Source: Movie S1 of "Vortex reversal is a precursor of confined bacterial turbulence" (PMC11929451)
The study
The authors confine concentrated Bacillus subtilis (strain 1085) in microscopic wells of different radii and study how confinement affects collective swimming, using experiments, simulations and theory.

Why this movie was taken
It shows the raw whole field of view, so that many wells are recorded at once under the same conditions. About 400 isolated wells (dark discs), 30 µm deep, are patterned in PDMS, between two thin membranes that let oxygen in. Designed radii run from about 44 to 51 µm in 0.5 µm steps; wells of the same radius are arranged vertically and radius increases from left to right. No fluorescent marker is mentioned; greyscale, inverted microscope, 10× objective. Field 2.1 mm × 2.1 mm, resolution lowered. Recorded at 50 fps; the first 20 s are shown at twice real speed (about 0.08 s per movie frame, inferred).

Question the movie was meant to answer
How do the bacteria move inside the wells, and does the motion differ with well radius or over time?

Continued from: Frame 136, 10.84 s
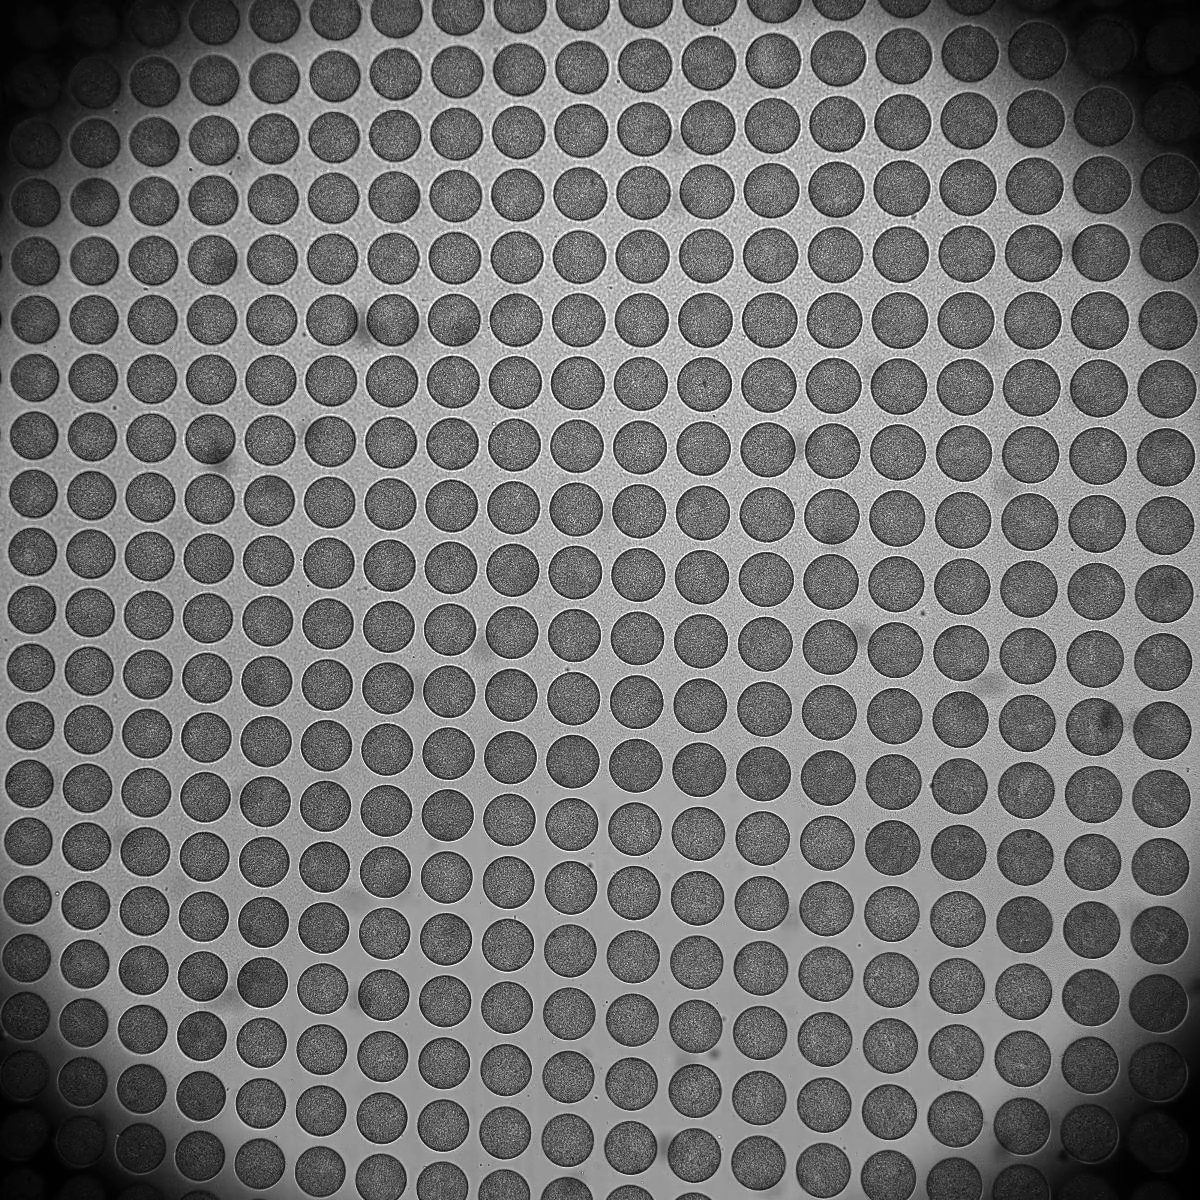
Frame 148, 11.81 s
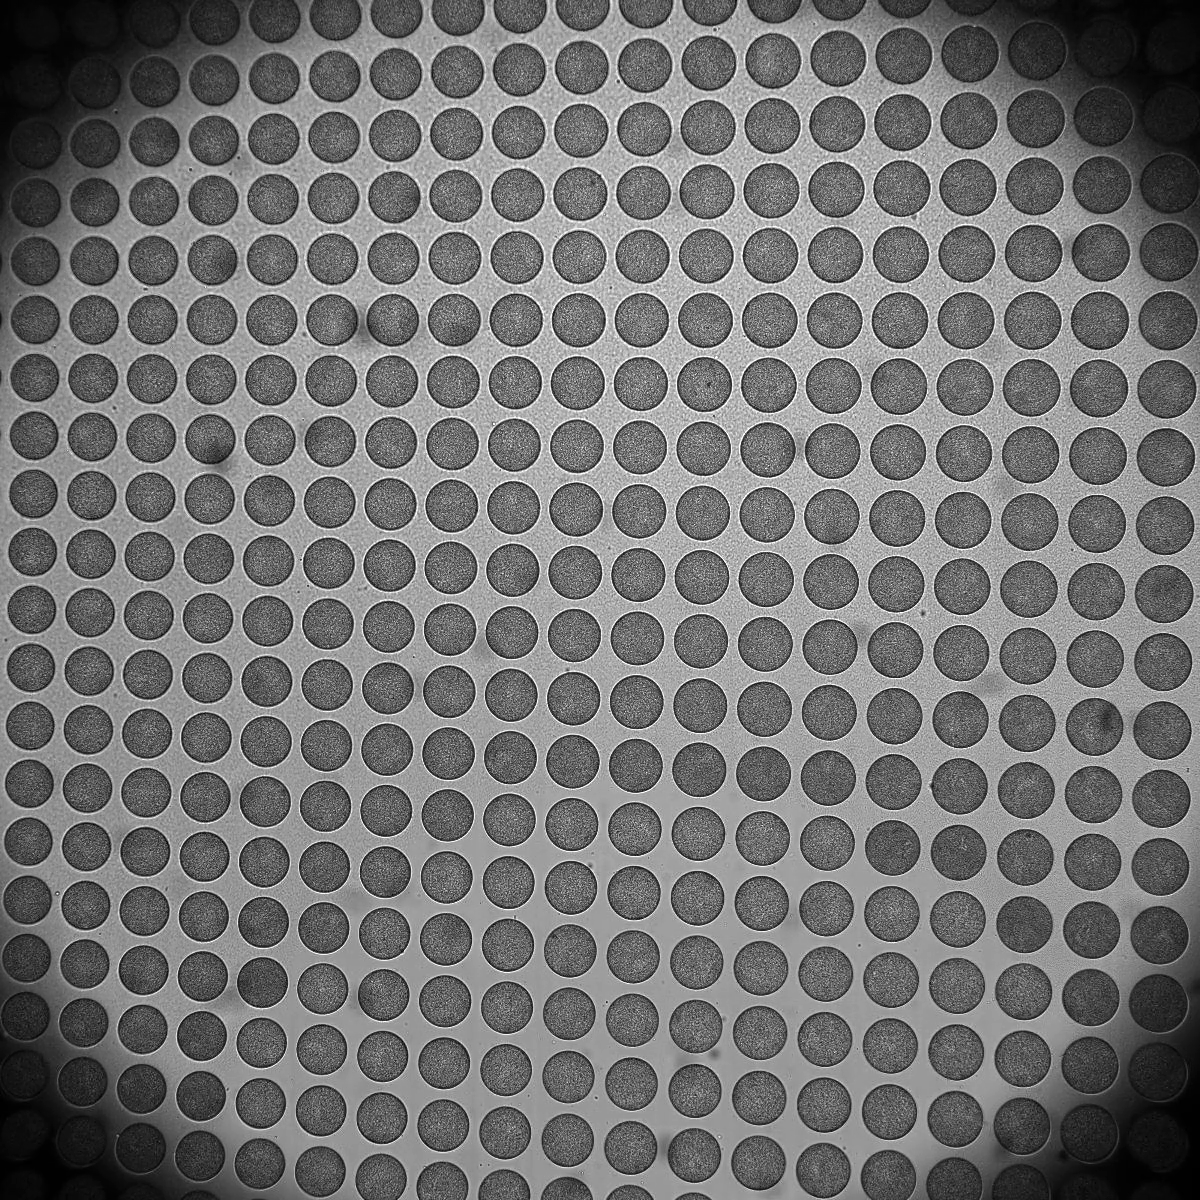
Collective motion in the mid-sized well passes through a lull. Local speed falls to about 8 µm/s, the lowest so far, and neither half shows strong streaming, although weak net clockwise rotation remains. The counterclockwise stream has faded, which probably clears the way for the clockwise swirl to spread over the whole well. The speck begins to move again, by about 7 µm, and ends about 7 µm from the centre on the far side of its arrival path, so it has crossed the middle.

A second faint speck near the wall of another well stays at one position, where it has been throughout, and only its contrast flickers within the grain. It is therefore probably stuck to a membrane, and says nothing about that well's circulation.

About 15 of 75 of the largest wells differ in net sense from the previous second, against 3 of 75 of the smallest. Density stays even everywhere.

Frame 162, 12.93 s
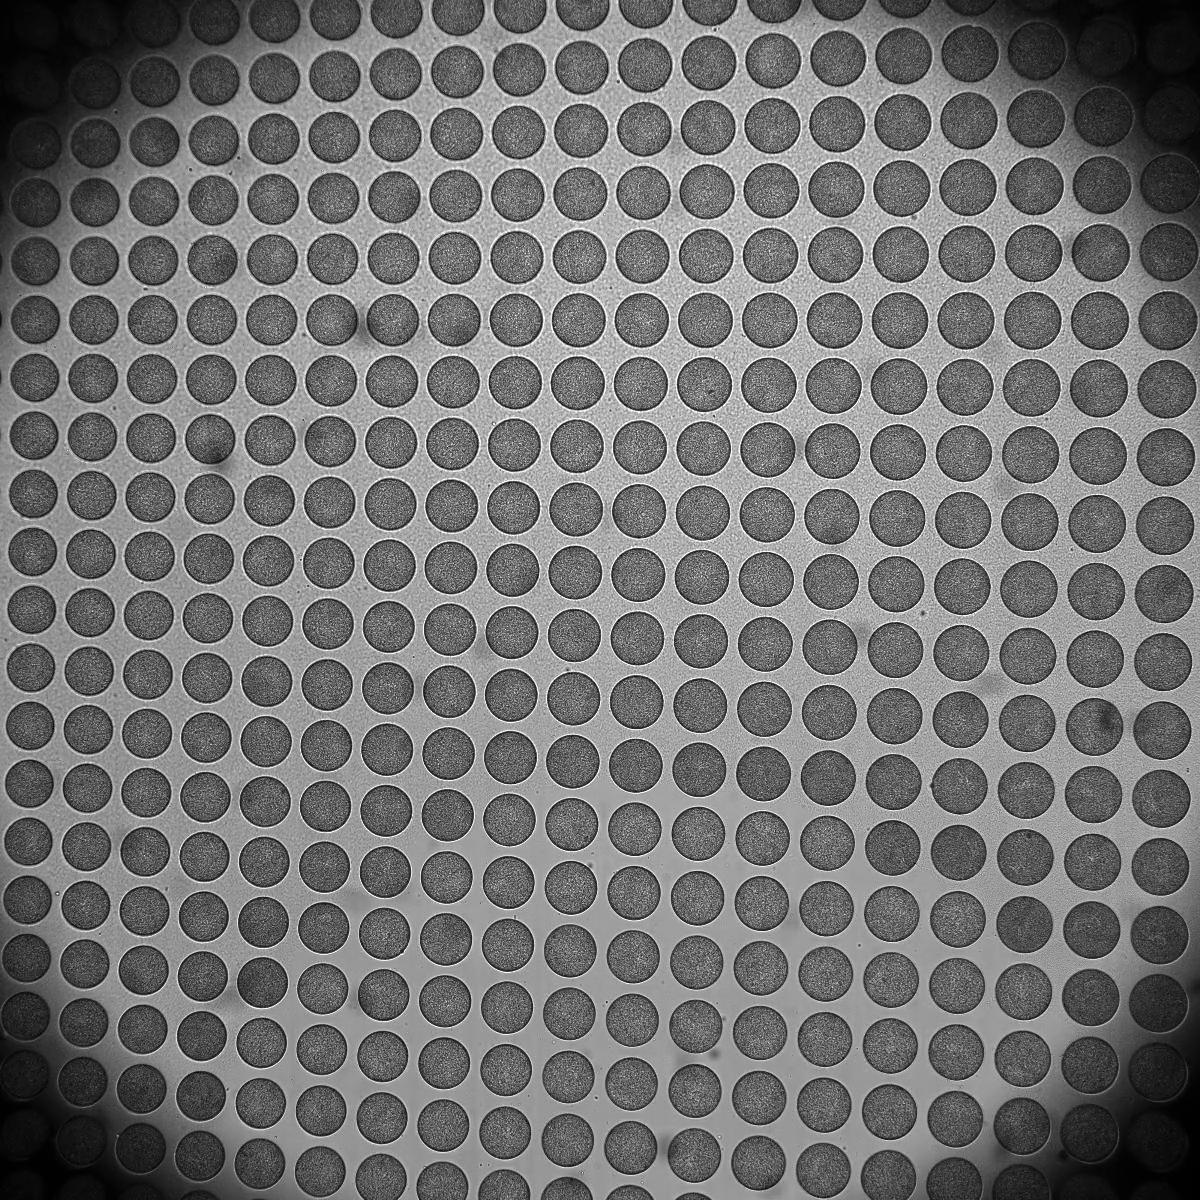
The bacteria in the mid-sized well re-form a circulation, now clockwise across the whole well. Both halves turn the same way at about 4–5 µm/s, and net rotation strengthens through the interval. The speck is carried about 12 µm, clockwise by about 40° and outward from about 7 to 17 µm from the centre, which also shows that it is not permanently stuck.

Cells and particle agree, so this is a reversal of the well-wide vortex and not a wobble of its core. The common counterclockwise direction was lost, paired swirls shared the well, and the surviving clockwise swirl then spread. Each cell kept swimming forward; what changed is which way the aligned group runs along the wall. The circular wall favours neither direction, so either can win.

Only 1 of 75 of the smallest wells differs in net sense from the previous second, against 13 of 75 of the largest. Density stays even at every radius.

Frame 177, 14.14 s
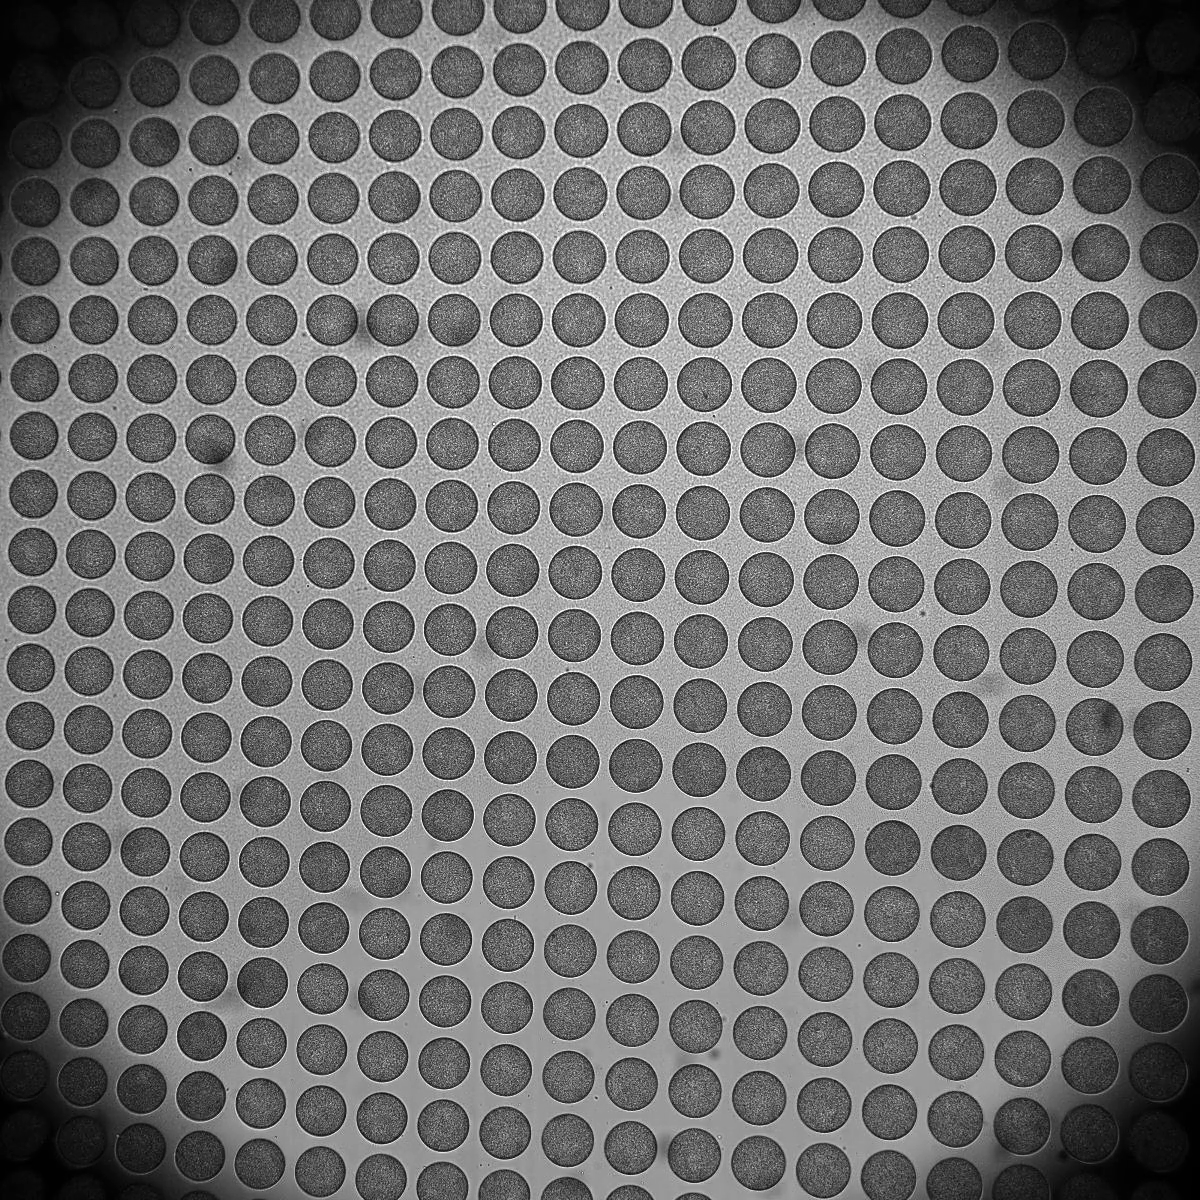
The clockwise vortex in the mid-sized well gains strength. Cells in every part of the well now circulate clockwise, at about 8 µm/s on average, and carry the speck about 14 µm in 1.2 s. It moves outward at first, then along an arc of about 20 µm radius, roughly as far out as during its counterclockwise travel. Because the motion of the cells and the particle matches in sense and rises together, a local jostle or a shifted core is unlikely.

The rise is slow compared with the fluid itself, which viscosity lets adjust within milliseconds in a well this small. The slow step is therefore probably the swimmers' alignment: each collision turns a rod only partly, so a common direction spreads through the population over seconds.

No well shows a clear change of sense in this interval, although weakly rotating wells still waver about zero. Cells still fill wells of every radius evenly.

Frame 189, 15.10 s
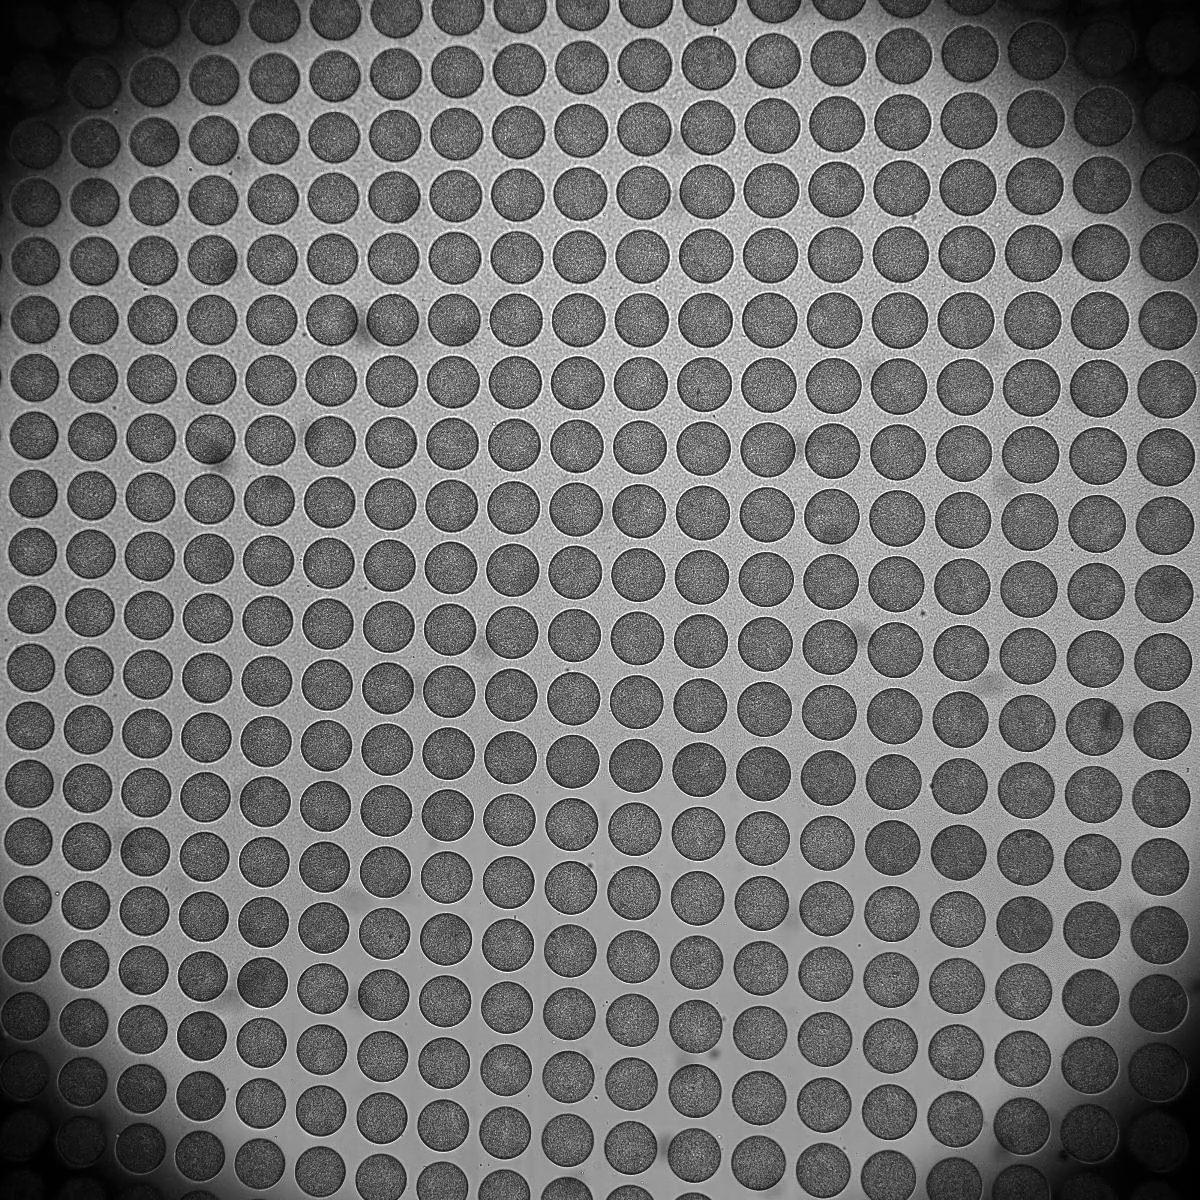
The bacteria in the mid-sized well keep a clockwise vortex. The grain circulates clockwise at about 9 µm/s on average, and the speck follows it for about 14–15 µm in this second, a turn of about 45° at 17–20 µm from the centre. Its speed, about 15 µm/s, equals that of its fastest counterclockwise arc, so the reversed vortex is about as strong as the first. That equality is expected if the wall guides cells along the circle without favouring a sense.

The two arcs and the cell motion together establish one reversal in this well. The switch in net rotation came near 8 s, several seconds before the speck, then near the quiet middle, could show it.

Elsewhere no well clearly changes sense. The smaller wells rotate about one and a half times as coherently as the largest, although cells swim locally at similar speeds, so radius seems to affect coordination more than swimming.

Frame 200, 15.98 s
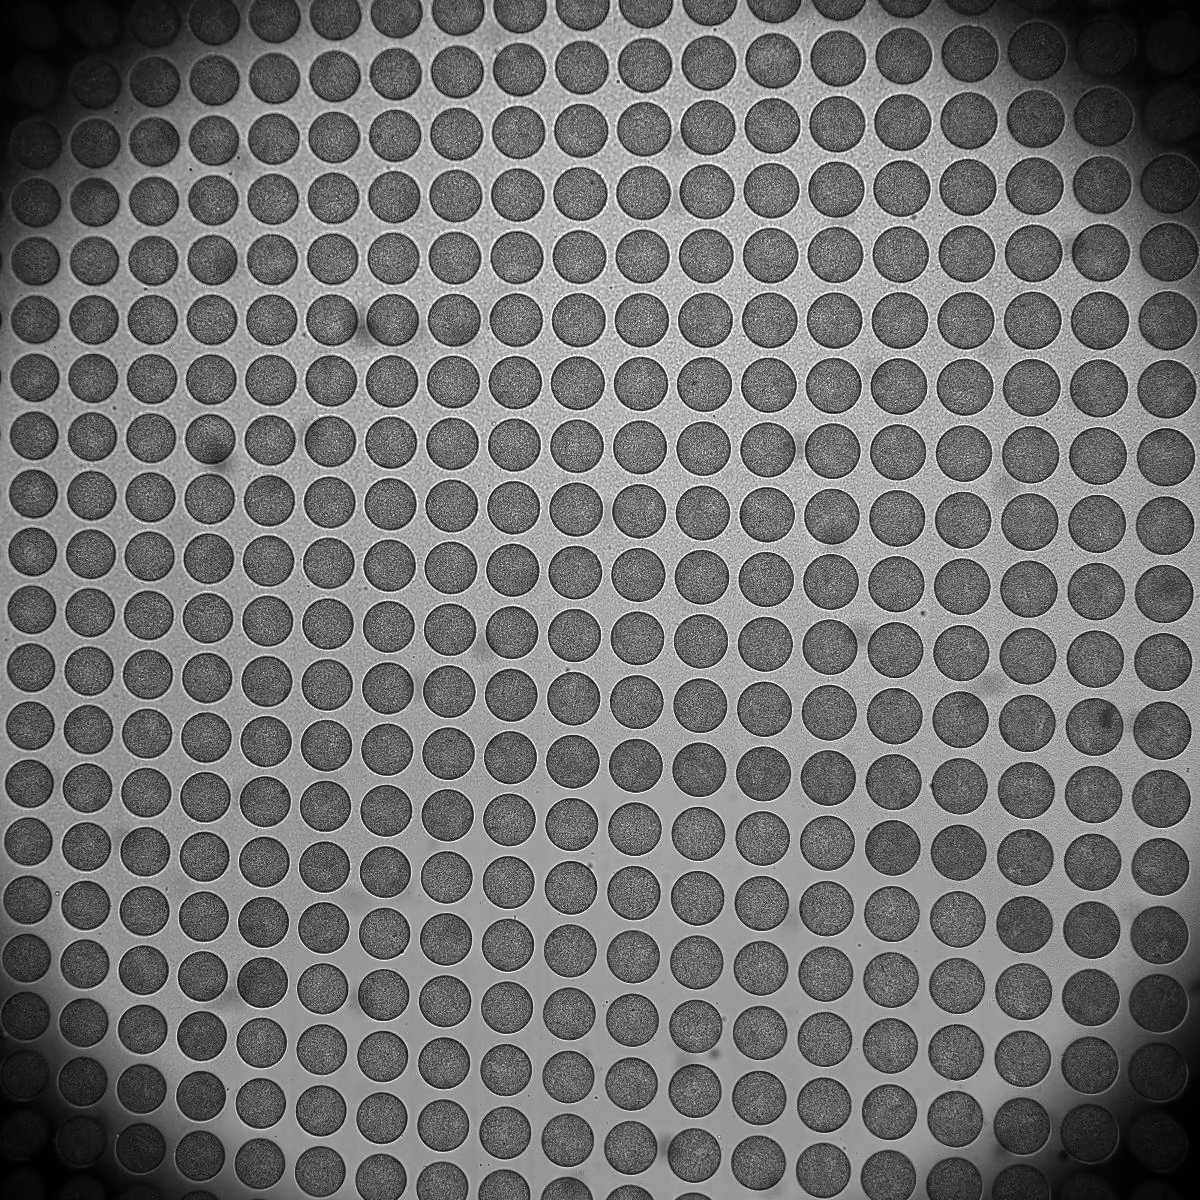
The clockwise vortex in the mid-sized well strengthens to its highest level yet. The grain's average circulation reaches about 14 µm/s, and the speck sweeps about 17 µm in 0.9 s, a sixth of a turn, at about 17 µm from the centre. One turn would now take about 5–6 s.

Cells and speck speed up together, so the particle has not merely moved into faster fluid away from a membrane. Local speed rises only modestly while net rotation more than doubles since the vortex re-formed, so most of the gain comes from alignment: more cells push along the same circular path, and their flows add instead of cancelling.

A few wells elsewhere clearly change sense in this interval while most do not, so strengthening here and reversal there proceed independently, as expected for sealed populations. Density remains even in wells of every radius, which again shows that direction, not cell number, is changing.

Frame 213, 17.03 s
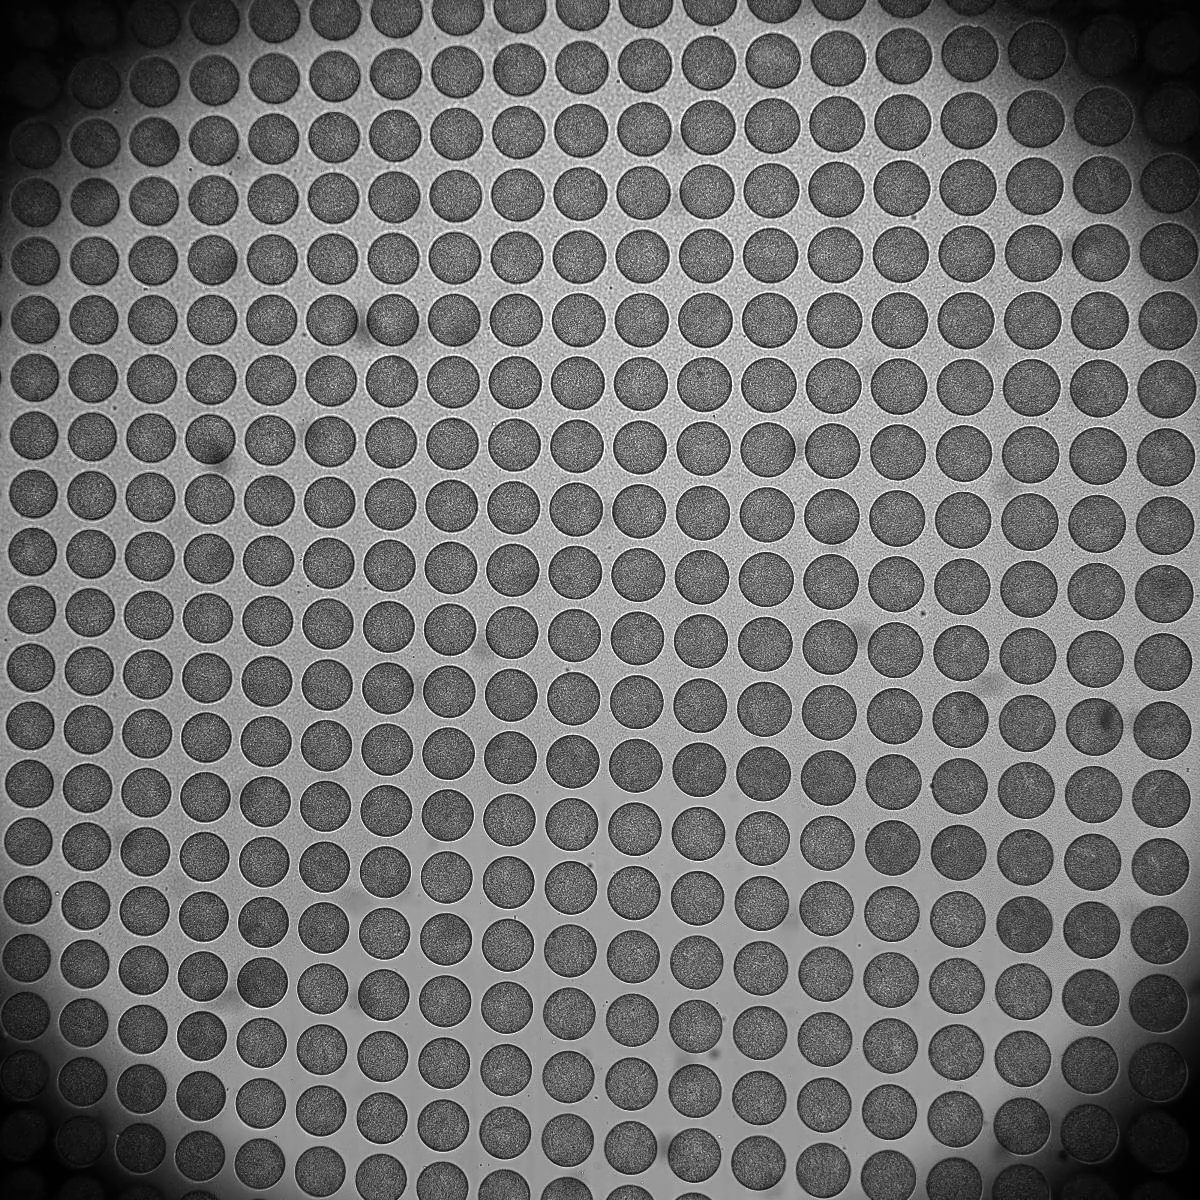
The clockwise vortex in the mid-sized well holds near its peak. The bacteria circulate at about 12 µm/s on average and carry the speck about 18 µm in this second, a sixth of a turn, so one turn would take about 6 s. The smooth arc, 17–20 µm from the centre, and the matching flow in all parts of the well fit a roughly centred vortex.

Over about 4 s the speck's speed has risen from about 12 to 18–19 µm/s and then levelled off, as the cells' net rotation did. A plateau is what friction would impose: once most swimmers are aligned, their pushes balance drag at the wall and at the two membranes, and further alignment adds little.

Small, middle and large wells keep the same ranking of rotational order as before, strongest in the smallest. Cells stay evenly spread in all of them.

